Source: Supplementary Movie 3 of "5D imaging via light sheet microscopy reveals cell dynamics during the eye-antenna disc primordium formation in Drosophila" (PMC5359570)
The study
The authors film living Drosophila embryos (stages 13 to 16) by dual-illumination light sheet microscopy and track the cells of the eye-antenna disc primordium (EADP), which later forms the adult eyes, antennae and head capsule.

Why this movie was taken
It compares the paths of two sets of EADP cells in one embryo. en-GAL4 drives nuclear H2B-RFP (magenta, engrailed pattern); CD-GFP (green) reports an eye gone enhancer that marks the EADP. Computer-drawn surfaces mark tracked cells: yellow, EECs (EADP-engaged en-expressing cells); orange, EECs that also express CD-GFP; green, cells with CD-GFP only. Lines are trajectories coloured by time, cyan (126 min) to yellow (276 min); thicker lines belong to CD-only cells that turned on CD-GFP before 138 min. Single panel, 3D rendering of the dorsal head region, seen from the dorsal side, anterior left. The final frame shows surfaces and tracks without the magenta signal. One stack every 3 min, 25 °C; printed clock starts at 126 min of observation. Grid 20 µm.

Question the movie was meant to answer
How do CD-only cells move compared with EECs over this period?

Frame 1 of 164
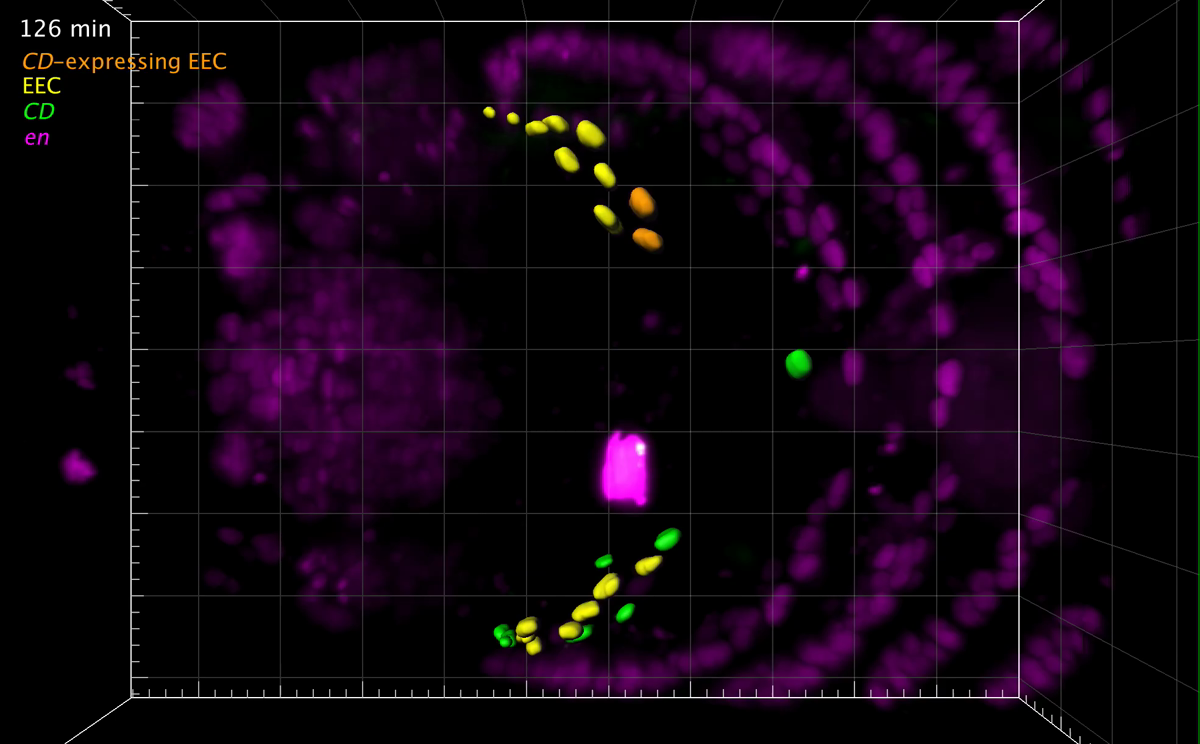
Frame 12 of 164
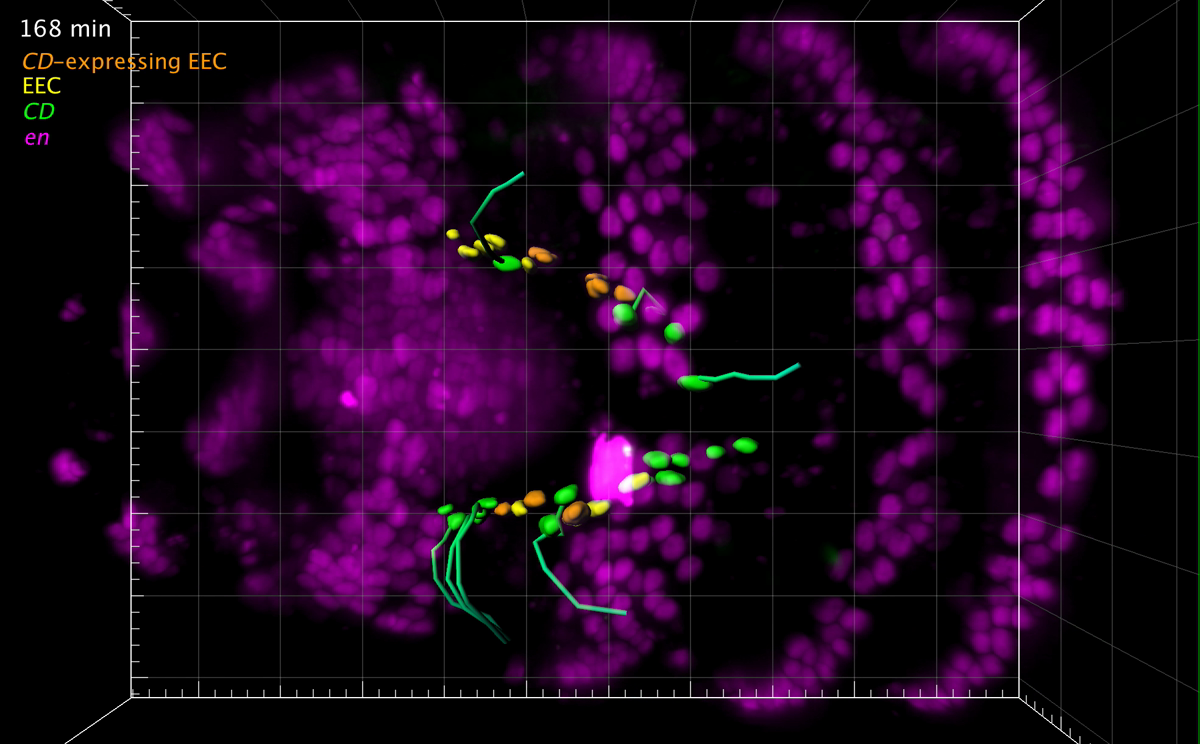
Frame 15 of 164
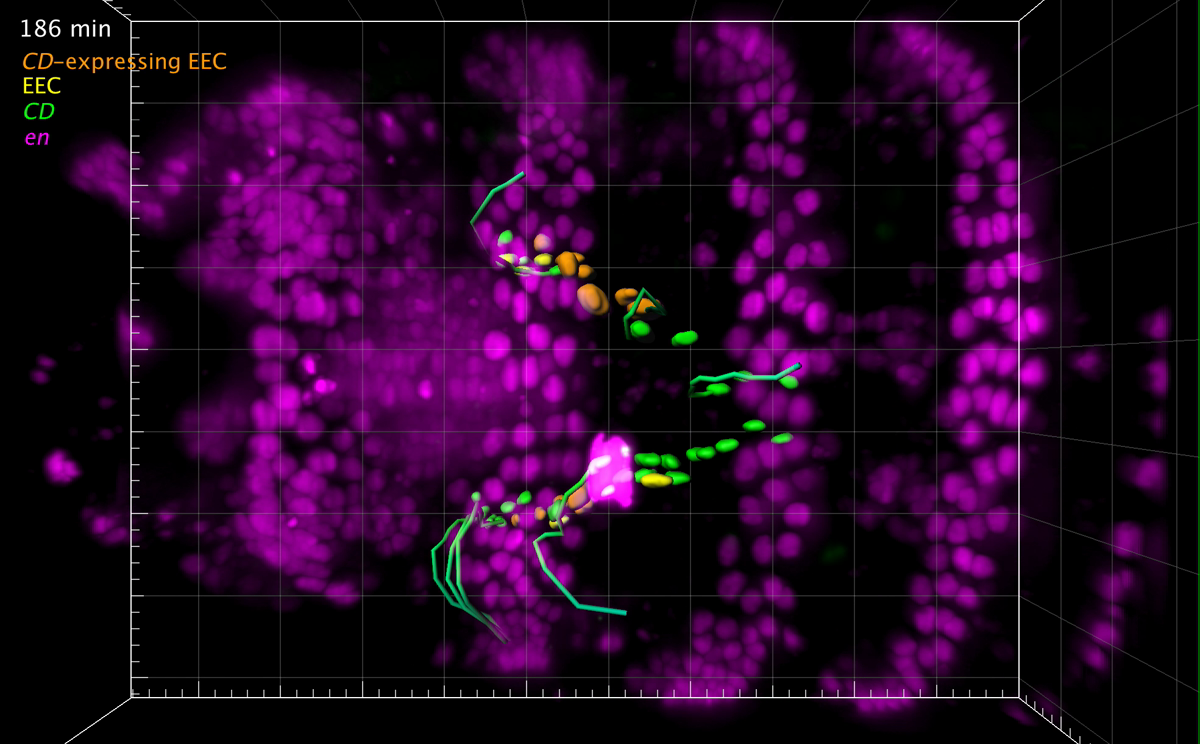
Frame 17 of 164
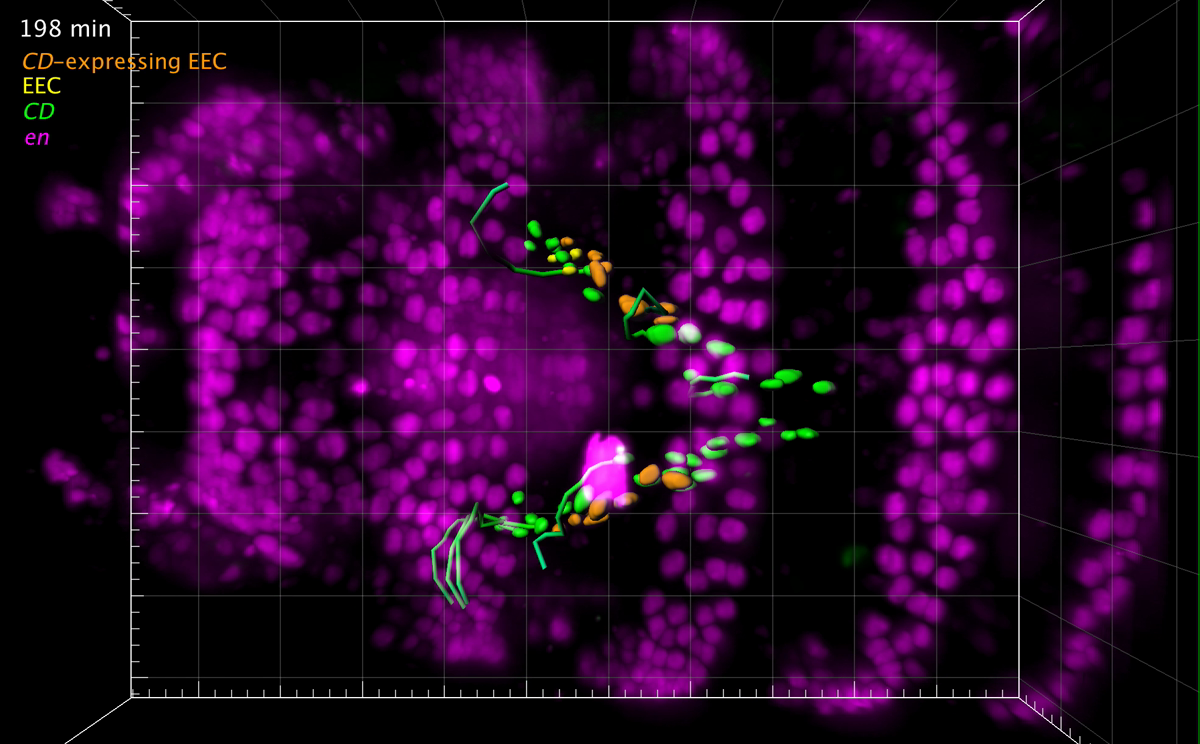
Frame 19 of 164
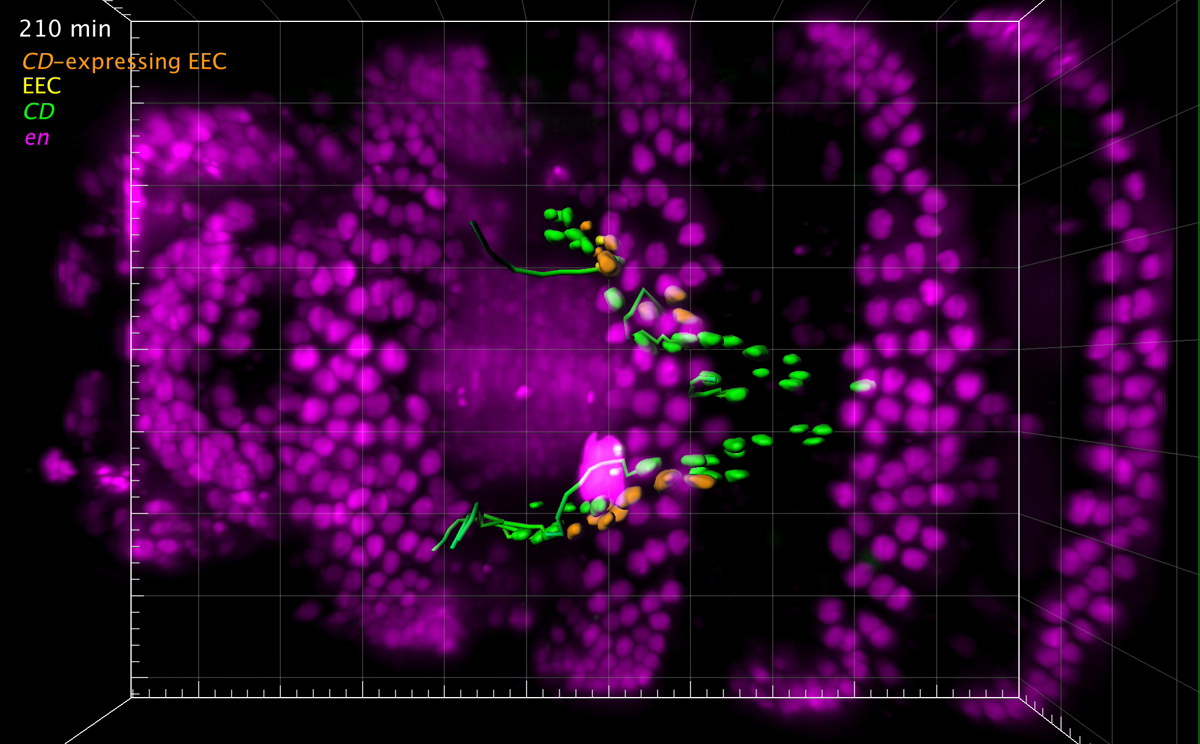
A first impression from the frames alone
CD switches on along the EEC row in opposite directions in the two halves. In one half the first CD-positive EECs sit at the inner, rear end of the row and the last CD-negative EECs remain at the front, until about 228 min. In the other half the first CD-positive EECs lie in the outer to middle part of the row (150 and 168 min), and a CD-negative EEC persists at the inner, rear end until about 186 min. The restored starting cells agree: CD-positive EECs are at the inner end in one half and near the outer trio of CD-only cells in the other. The tracked early CD-only cells are biased the same way: one half has four lateral ones, the other has one lateral and one medial, plus the lone cell near the midline. Bilateral primordia are expected to pattern symmetrically, so this suggests noisy onset or unequal signalling between sides. Against it, the drawn classes depend on a detection threshold, an untracked CD-only cell sits at the inner end of the laterally biased row at 126 min, and the 126 min drawing disagrees with the restored cells on how many EECs are positive.

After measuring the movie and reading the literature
Eye-precursor cells light up unevenly on two sides
In one fly embryo, the cells drawn as switching on an eye gone reporter first sit at the inner, rear end of the precursor row on the right (3 of 10 cells) but in the outer and middle part on the left (2, then 3, of 8); whether this is gene activity or a way of calling very dim cells is untested.

Whether these cells truly switch on in different orders cannot be tested here: the raw reporter signal of single cells is not recoverable. Movie 1's displayed GFP does not separate cells drawn as on from cells drawn as off.

What can be seen is the drawing. The eye gone (CD) reporter comes on cell by cell along a short row of engrailed-positive cells (EECs) in each half of the eye-antenna primordium. On the right, the first cell is at the rear, inner end at 78 min, and at 126-138 min the three rearmost of ten are on (p = 0.017). On the left, the first two of eight are in the front and middle (p = 0.43-0.86), with a weak outer lean later (p = 0.11 at 150 min). The left is mixed, not a mirror-reversed wave: at 192 min its inner cells are on while a mid-row cell is still off. The sides differ more than shuffled labels would at each of five times (p = 0.003-0.04), but these are the same cells re-seen in one embryo.

Detection could produce this. Median GFP in EECs is flat until about 160 min (Fig. S5b), so most calls were made near background. A haze covers 5 of 7 right negative cells at 126 min, and a chorion remnant lies above the left inner end. Several measurements go against these as sole causes: the right front cells stay negative after leaving the haze, left inner cells are negative at 126 min while clear of the remnant and beside CD-only cells called on, and the first left positives lie deeper than the negatives. I therefore no longer call it an artefact; general threshold calling (about 40%) and real random onset (about 35%) are close.

A third possibility is that the rows are not matching cells. EEC number is very uneven between sides, about four against a dozen or more in one embryo (Fig. S4).

The only other embryo, Movie 4, does not show opposite order: its first cells are lateral in both halves, with EECs unmarked. Its lower half leads, 7 cells to 2 at 144 min, and the left leads in the first embryo too. Two embryos cannot separate body side from imaging side.

The nearest paper is the source. It draws these colours (Fig. 2i-l) and counts by side (S5a), but pools sides for onset and does not discuss order. Only the side comparison is new, for one embryo.

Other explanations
1) Real cell-by-cell variation in onset, differing at random between sides, about 35%. For: mixed left order; side difference beyond shuffling in this embryo; no spatial preference of new CD-only cells relative to EECs. Against: clean right order; no raw intensities; one embryo.
2) The two rows are not matching cells, about 15%: en-positive membership is very uneven between sides (4-14 per primordium in six embryos; in Fig. S4 embryo 2 about 4 traces left against a dozen or more right; 8 and 10 here). If each side samples a different part of the primordium, 'order along the row' is not comparable. Against: both rows here span a similar length and follow similar paths.
3) Manual class or track error, about 5%. For: manual tracking, conflicting 126 min drawings. Against: Movies 2 and 3 otherwise agree, though they share one analysis.
4) A fixed difference in signalling between sides, about 5%. For: lower half leads in CD+ count in both embryos (Fig. S5a, about 9 against 4 near 126 min; Movie 4, 5 against 2 at 138 min and 7 against 2 at 144 min, midline cell left out). Against: two embryos; body side not stated for Movie 4; a fixed imaging bias predicts the same; counts converge by about 210 min; opposite order not seen in embryo 2.

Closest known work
PMC5359570 (source, opened) is nearest: same embryo, same colours, counts per side and pooled onset times. Left as new: only the comparison of order along the EEC row between sides, one embryo. PMC9512784 (opened, passages): random left-right differences of Drosophila wing primordia as developmental noise; size, not reporter onset. PMC6221364 (opened, passages): hunchback transcription is more variable near its expression boundary in live early embryos; different gene, stage and method. PMC9836018 (opened, passages): segmental origin of this disc; nothing on onset order there. PMC3544345 (abstract only): Xenopus eye field hyperpolarises usually first on the right; different animal and signal. Searches 26, 27, 32-36 gave no paper on eyg onset order in the two primordia; this is limited to titles and abstracts.

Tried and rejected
Calling the finding an artefact outright: withdrawn, because haze, remnant and simple depth loss each failed as sole cause. 'Opposite directions': narrowed, because no left time point is significant alone (p 0.11-0.86) and the last left negative is mid-row. Raw GFP test of labels in Movie 1: no separation, display too dim. Repeated frames: frames 1-5 are a near-static hold at 126 min, frames 6-30 all change.

